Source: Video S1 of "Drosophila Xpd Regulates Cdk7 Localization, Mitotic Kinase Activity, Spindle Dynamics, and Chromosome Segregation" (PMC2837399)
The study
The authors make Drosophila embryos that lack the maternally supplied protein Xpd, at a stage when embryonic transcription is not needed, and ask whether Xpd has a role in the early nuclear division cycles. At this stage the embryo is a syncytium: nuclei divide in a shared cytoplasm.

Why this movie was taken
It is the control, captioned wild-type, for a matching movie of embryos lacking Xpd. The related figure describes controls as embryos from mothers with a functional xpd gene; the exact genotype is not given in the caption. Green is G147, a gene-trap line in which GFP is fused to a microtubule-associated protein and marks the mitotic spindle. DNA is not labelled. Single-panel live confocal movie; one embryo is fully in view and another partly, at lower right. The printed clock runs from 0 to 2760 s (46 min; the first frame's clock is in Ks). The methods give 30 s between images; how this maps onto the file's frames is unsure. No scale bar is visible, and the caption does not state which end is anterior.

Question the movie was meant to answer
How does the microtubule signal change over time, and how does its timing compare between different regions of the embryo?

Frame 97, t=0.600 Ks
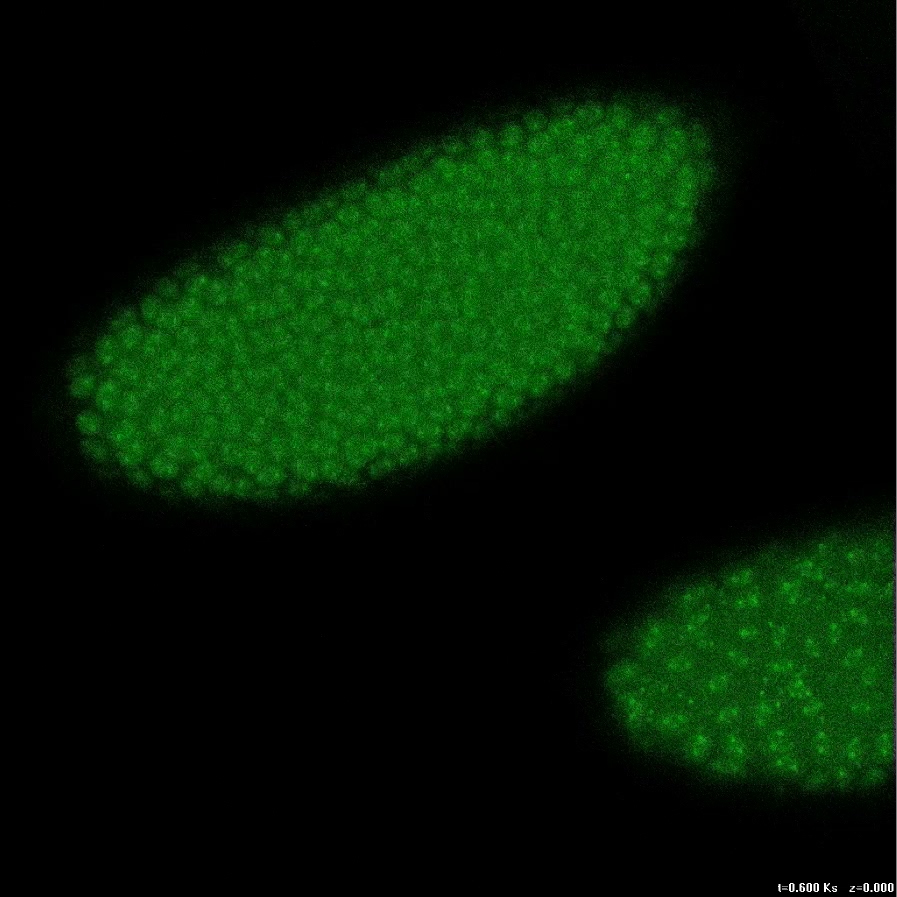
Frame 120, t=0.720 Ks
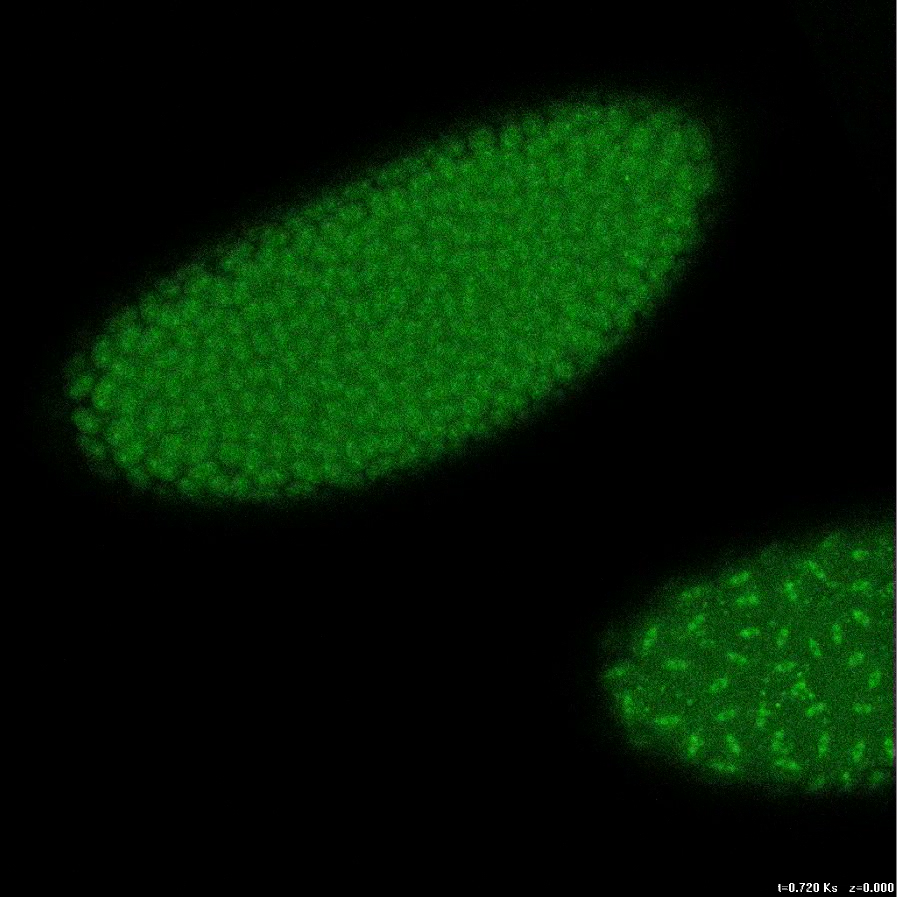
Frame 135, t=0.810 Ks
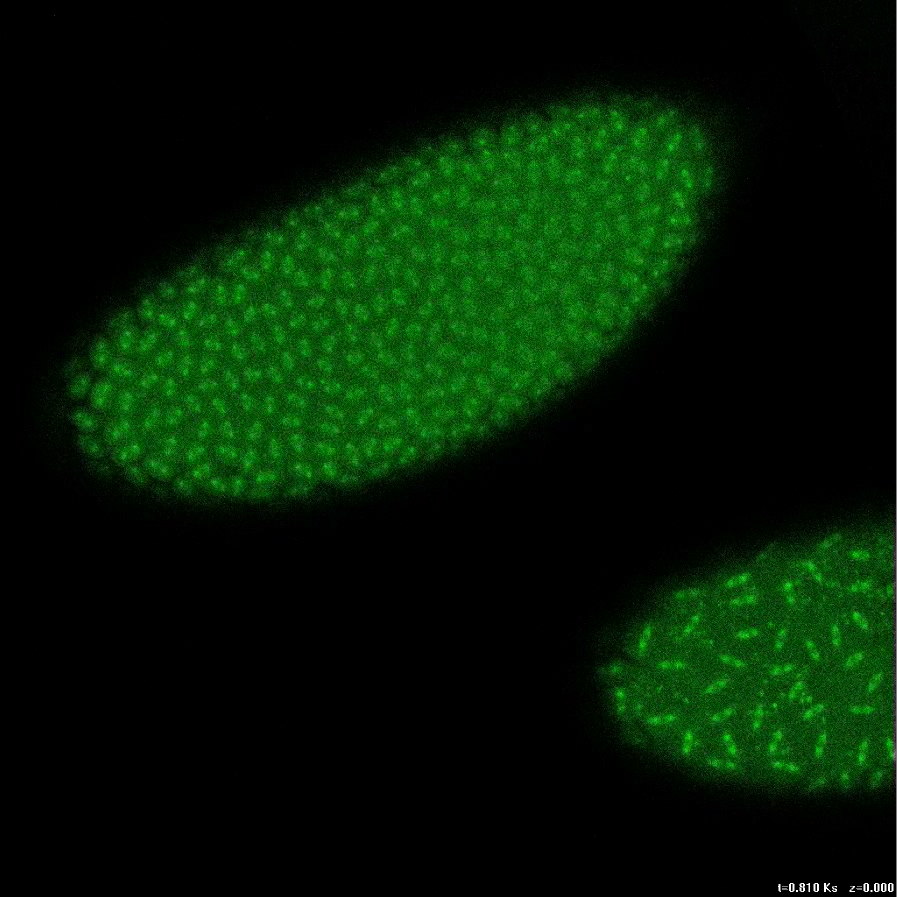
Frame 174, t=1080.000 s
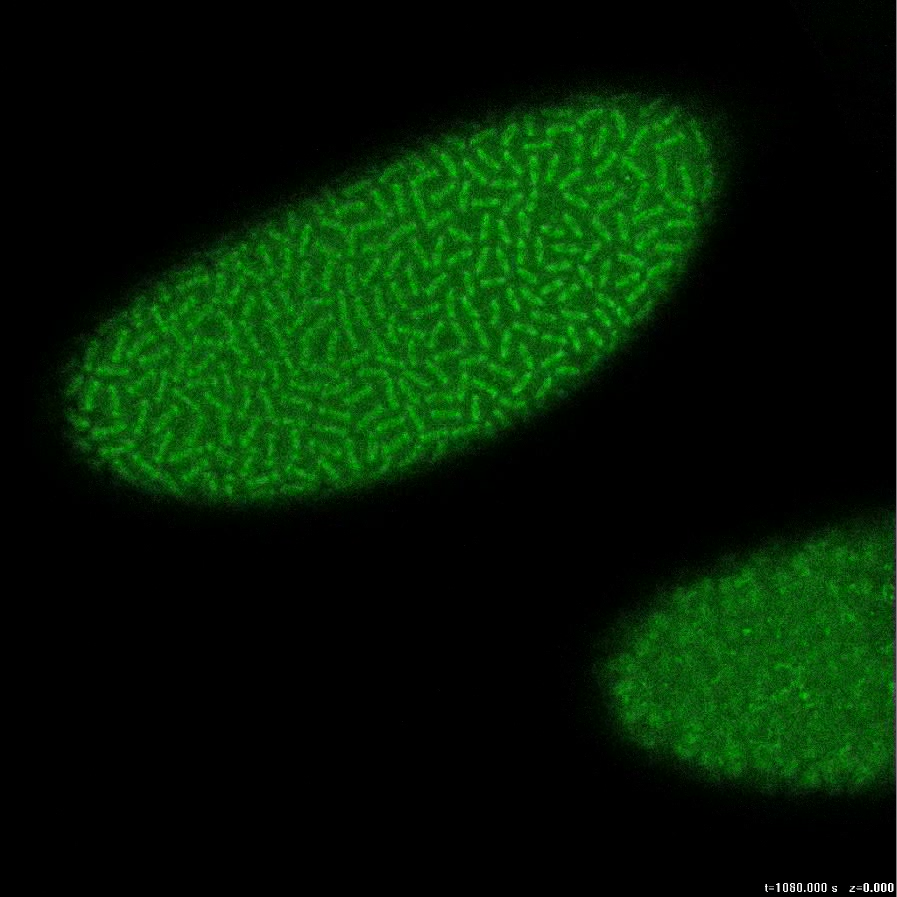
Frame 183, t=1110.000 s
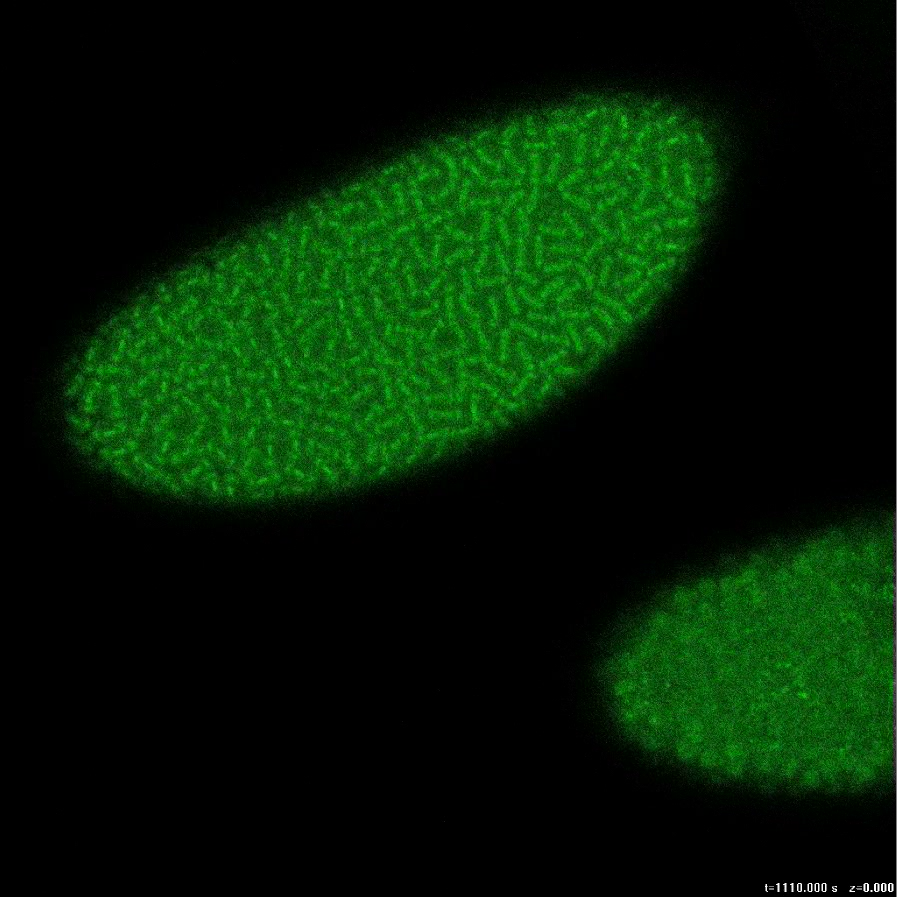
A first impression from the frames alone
A group of G147 points stays bright through interphase and outlasts two rounds of spindles. Seen: a tight group of points is clear by about 600 s. It stays punctate among the spindles near 720-870 s, persists through interphase when the other arrays are soft, remains near the same place through the mitosis around 1800-1980 s, and is still visible at 2760 s. Established: centrosomes can detach from nuclei or stay at the cortex after damaged nuclei sink. Inference: these may be free centrosomes or a patch of nuclear fallout. Their brightness in interphase is unusual, because ordinary centrosomes in the same cytoplasm are barely resolved then. The group may therefore keep an unusually high microtubule density out of step with its surroundings, or it may not be centrosomal at all (a G147 aggregate or yolk-related body).

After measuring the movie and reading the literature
One stray microtubule point stays bright between divisions
In one control fly embryo, one point in a small cluster stays bright through two successive rests between nuclear divisions when spindle-pole signal nearby fades; it may be a centrosome left by a failed division, but no centrosome or DNA marker was imaged.

The tests that would identify these points, a centrosome marker, a DNA marker and a deep z-stack, do not exist for this movie. What can be said is narrower than the first reader's claim.

A cluster is present in the neighbouring control embryo, but only one point, P1, of the cluster stays steadily bright. After the repeated frames were averaged into 93 true 30-s images, P1 could be followed from 600 to 2700 s. It is the brightest local maximum of the analysed face in 2 of 2 later interphases, at 64 and about 54 grey levels above background whatever the tracker radius or direction. Over the same stages the embryo's 99th intensity percentile falls from 67 to 25, and from 49 to 19. Companions dim, and 2-4 detections remain at the end. P1's mitotic values are less secure, since one tracker setting slips off it. It was also dim, 24-42, in the preceding interphase, and rose as the next mitosis began.

What might it be? By eye, irregular spindles lie beside the points in both mitoses that follow. After the second, a shallow dark patch lies among them, rare in the other embryo (0-20 of about 350 windows per period). But no such patch stands out in the first later interphase, when P1 is already bright (51 of 59 windows as dark). P1's two-lobed shape proved no different from ordinary maxima, so it is no longer used as evidence.

The best reading remains a centrosome detached at a site of failed division, perhaps with loss of a nucleus, at about 55%. A G147 aggregate is the main rival, at about 25%. Steady brightness favours the aggregate; the disturbed neighbourhood and the rise at mitosis favour the centrosome. Neither cause nor mechanism was tested.

The kind of event is known. The source paper shows free CNN-positive centrosomes in DNA-free areas of fixed Xpd-deficient embryos (Fig 3C-E), and its Fig 5D shows some defective divisions in rescue controls. A luna study lists centrosomes without DNA in a control-RNAi entry. Finding a similar patch in a control would therefore be ordinary. Video S2 does not repeat it (0 of 1), although its blur limits the test, and the other embryo in the main movie lacks it.

What is left is small: one point, in one embryo, that fails to dim in two interphases. The idea of a detached centrosome escaping the cell-cycle rhythm is not excluded, but I put it at 8%.

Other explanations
1) G147 aggregate or other non-microtubule body, about 25%. For: steady brightness over 35 min, little movement. Against: P1 brightens at 480-720 s (although a focus change or the embryo's own rise in signal could do that); it lies with disturbed spindles. Not excluded.
2) Yolk-related or autofluorescent body, about 8%. For: steady brightness. Against: no such cluster in the other embryo. No autofluorescence channel exists to test it.
3) Ordinary centrosome, or small residual spindle, seen through a local focus or depth difference, about 9%. For: single plane or projection of unknown depth; P1's mitotic level is like ordinary maxima. Against: nearby structures dim normally.
4) Imaging or tracking artefact, about 3%. For: radius-2 backward track jumps off in mitosis. Against: P1 is visible in independent 30-s images and interphase values hold for every tracker setting.

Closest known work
PMC2837399 (source, opened by passages and figures): nearest. Same: free centrosomes in nucleus-free patches at the same stage. Differs: fixed mutant embryos with centrosome label. 
PMC4051582 (luna, opened by passages): centrosomes left at the periphery after nuclear fallout; its control table lists 12 centrosomes without DNA in 2 areas for a white-RNAi prophase entry, so this occurs in controls. Differs: fixed.
PMC3566930 (mof, opened by passages): free centrosomes attributed to fallout in mutants; fixed.
PMC10911390 (opened by passages): nucleus-free asters in interphase-arrested gnu mutants and explants; not in a cycling control embryo.
PMC5419478 (review, opened by passages): background.
PMC10898259 (search opening only, not opened): centrosome size follows the cell-cycle oscillator.
Left as new: one G147 point followed live through two mitoses in a control, and its failure to dim in 2 of 2 interphases.

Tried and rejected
Group-wide persistence: rejected, only P1 (1 point) holds steady. P1 splitting or becoming two-lobed around mitosis: withdrawn, ordinary maxima give the same fit gain. A nucleus-free gap throughout: rejected, absent in the first later interphase and shallow in the second (which replaces the flawed big-embryo test of). A 3-5-fold fall of ordinary points: replaced by the unselected percentile comparison, about 2.6-fold, because the tracks excluded the brightest 25 seeds. Strict constancy through mitosis: weakened by the radius-2 backward track. Saturation and repeated frames: checked and not the cause. Nuclear-cycle number of the neighbour: not assigned, automatic counts mixed poles and spindles. First null-track run crashed and was rerun.

